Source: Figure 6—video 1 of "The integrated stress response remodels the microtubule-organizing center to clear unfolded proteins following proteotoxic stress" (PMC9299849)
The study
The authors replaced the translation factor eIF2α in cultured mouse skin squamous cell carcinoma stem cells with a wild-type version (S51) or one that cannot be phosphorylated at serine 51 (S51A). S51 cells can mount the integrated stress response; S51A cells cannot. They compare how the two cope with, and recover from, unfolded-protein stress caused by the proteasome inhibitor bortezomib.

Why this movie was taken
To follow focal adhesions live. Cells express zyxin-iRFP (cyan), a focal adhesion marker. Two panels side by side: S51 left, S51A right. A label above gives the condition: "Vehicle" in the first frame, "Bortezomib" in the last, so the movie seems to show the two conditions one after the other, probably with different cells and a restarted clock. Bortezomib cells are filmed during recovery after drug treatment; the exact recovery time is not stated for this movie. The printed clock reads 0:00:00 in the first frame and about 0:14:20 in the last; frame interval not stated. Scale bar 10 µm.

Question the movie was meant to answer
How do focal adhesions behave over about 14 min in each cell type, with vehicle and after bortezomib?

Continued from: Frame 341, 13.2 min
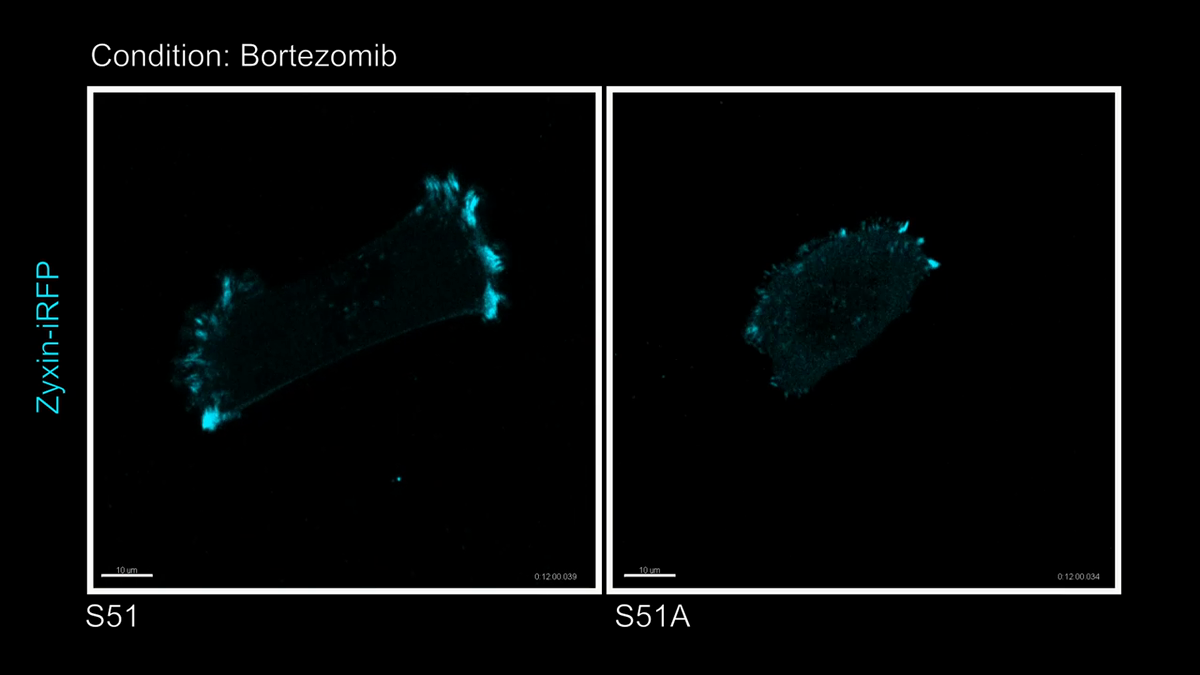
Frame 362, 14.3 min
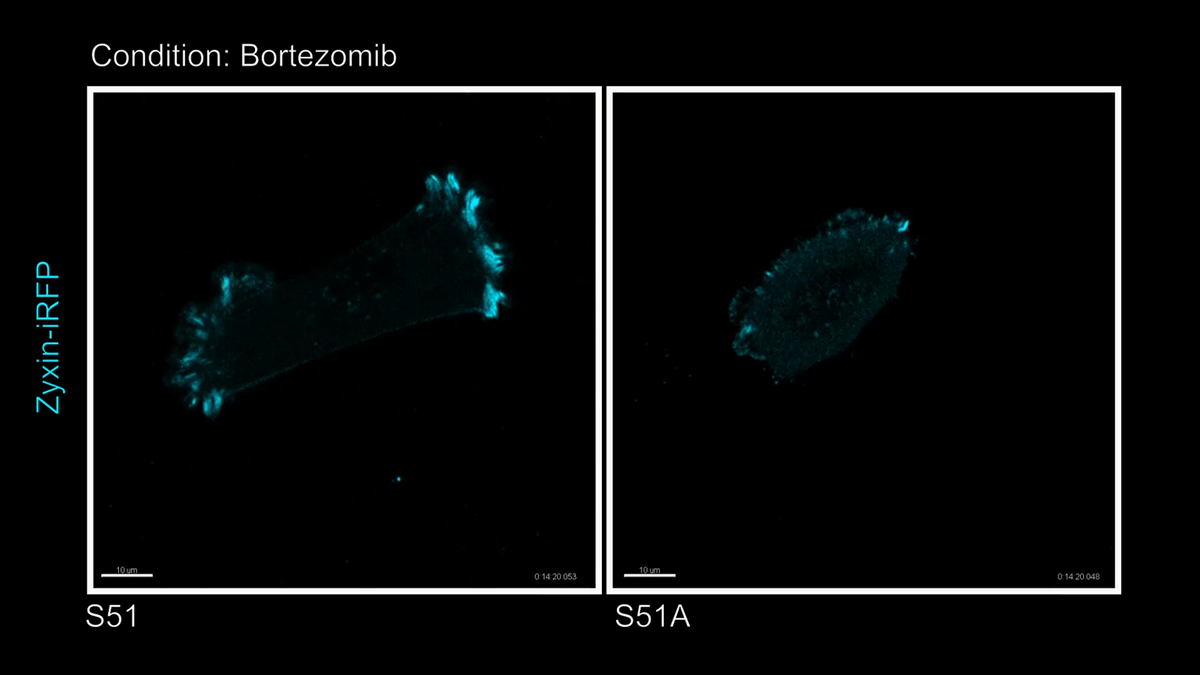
The S51 cell begins to unload the corner plaque it condensed earlier. Over about two minutes this plaque loses some two thirds of its zyxin, splits into smaller streaks and slides about 3 µm inward with the adjoining long side, probably as actomyosin pull exceeds its hold. The same end advances too: the neighbouring edge creeps outward as streaks lengthen, and the small lobe with fine adhesions at its other corner keeps widening. The far clusters stay put, so turnover is concentrated at one end.

The S51A cell releases its remaining side-corner anchor in a similar way. The anchor dims and slides inward for more than a minute, then loses nearly all its remaining zyxin in about 20 s, and that margin pulls in; the lower tip also withdraws. Meanwhile the cell extends rounded lobes from the opposite end and upper margin, rimmed with mostly small adhesions, while one upper anchor persists. It thus shifts its footprint.

At the end of recording, both stressed cells still couple protrusion with release, but with different balances. The S51A cell now holds about a third of the adhesion area it started the clip with, while its cell-body zyxin is almost unchanged, so fading of the reporter is not the explanation. The S51 cell has kept almost all of its area. This fits stronger adhesion maintenance with eIF2α phosphorylation, but one cell each cannot establish that.

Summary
Focal adhesions link matrix-bound integrins to contractile actin. Zyxin gathers where they bear tension, so its gain or loss marks maturation or unloading. With vehicle (0.0–6.9 min of movie; printed clock 0:00–14:40), the S51 cell extended fans by 8:00 and resolved their fine adhesions into brighter anchors by 12:00. It drew in the opposite margin and partly released its corner plaques by 14:40. The vehicle S51A cell did a smaller version of the same: it advanced and anchored its lower margin, mostly by 8:00, while steadily drawing its upper margin in to a concave arc.

After a blank at 7.1 min, apparently different, bortezomib-treated cells appear (7.6–14.3 min; clock 0:00–14:20). The S51 cell stays stretched between two ends gripped by thick clusters, remodelling mainly at one end: a corner plaque condenses by 8:00, then splits and slides after 12:00 while fine adhesions spread beside it. The S51A cell retracts by 4:00, loses most of its large lower plaque between 4:00 and 8:00, and anchors a new upper edge by 12:00. It also builds a replacement cluster at its lower tip but loses it within a minute, and ends with small peripheral adhesions around protruding lobes and one bright upper anchor.

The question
The movie answers partly. All four cells assemble and lose adhesions within about 14 minutes, and all four protrude, so neither stress nor loss of eIF2α phosphorylation abolishes turnover. What differs is the balance. With vehicle, adhesion area is roughly constant in the S51 cell and rises by about half in the smaller S51A cell. After bortezomib, the S51 cell loses only about a tenth of its area, whereas the S51A cell loses about two thirds (7.6 to 14.3 min), although its cell-body zyxin hardly changes. Replacement adhesions form in it but mostly stay small or are lost. This fits a need for eIF2α phosphorylation to maintain strong adhesions under stress. However, S51A adhesions were already smaller with vehicle, and one cell per condition cannot separate stress, genotype and individual variation.

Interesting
1. The stressed S51A cell moved most: its centre shifted about 13 µm, against 5 µm in the stressed S51 cell and 7–8 µm in the vehicle cells. Yet in the same study's scratch movies, bortezomib-treated S51 cells advance into the wound over about seven hours and S51A cells hardly do. The shift may therefore be slippage led by failing anchors rather than productive migration, or this cell may be unusual. Confidence is low to moderate. Tracking many sparse cells together with their adhesion lifetimes would test this.

2. The stressed S51 cell has adhesions only at two opposed ends, between almost bare, inward-bowed sides, and lengthens from about 65 to 71 µm. It may be caught in a tug-of-war that limits net migration. The geometry is clear; the forces are inferred. Traction force microscopy, or laser release of one end, would test this.

3. Large anchors in both stressed cells slid inward by 2–3 µm while losing zyxin over two to three minutes; only the last step was abrupt in the S51A cell, whose anchor was also smaller. Sliding before disassembly is what a local burst of contractility produces when microtubules target an adhesion and then withdraw in other cells (PMC11217342). Microtubules are not seen here, so this is a guess. Imaging zyxin with an integrin and microtubules, with and without myosin inhibition, would test whether whole adhesions detach or only zyxin leaves.

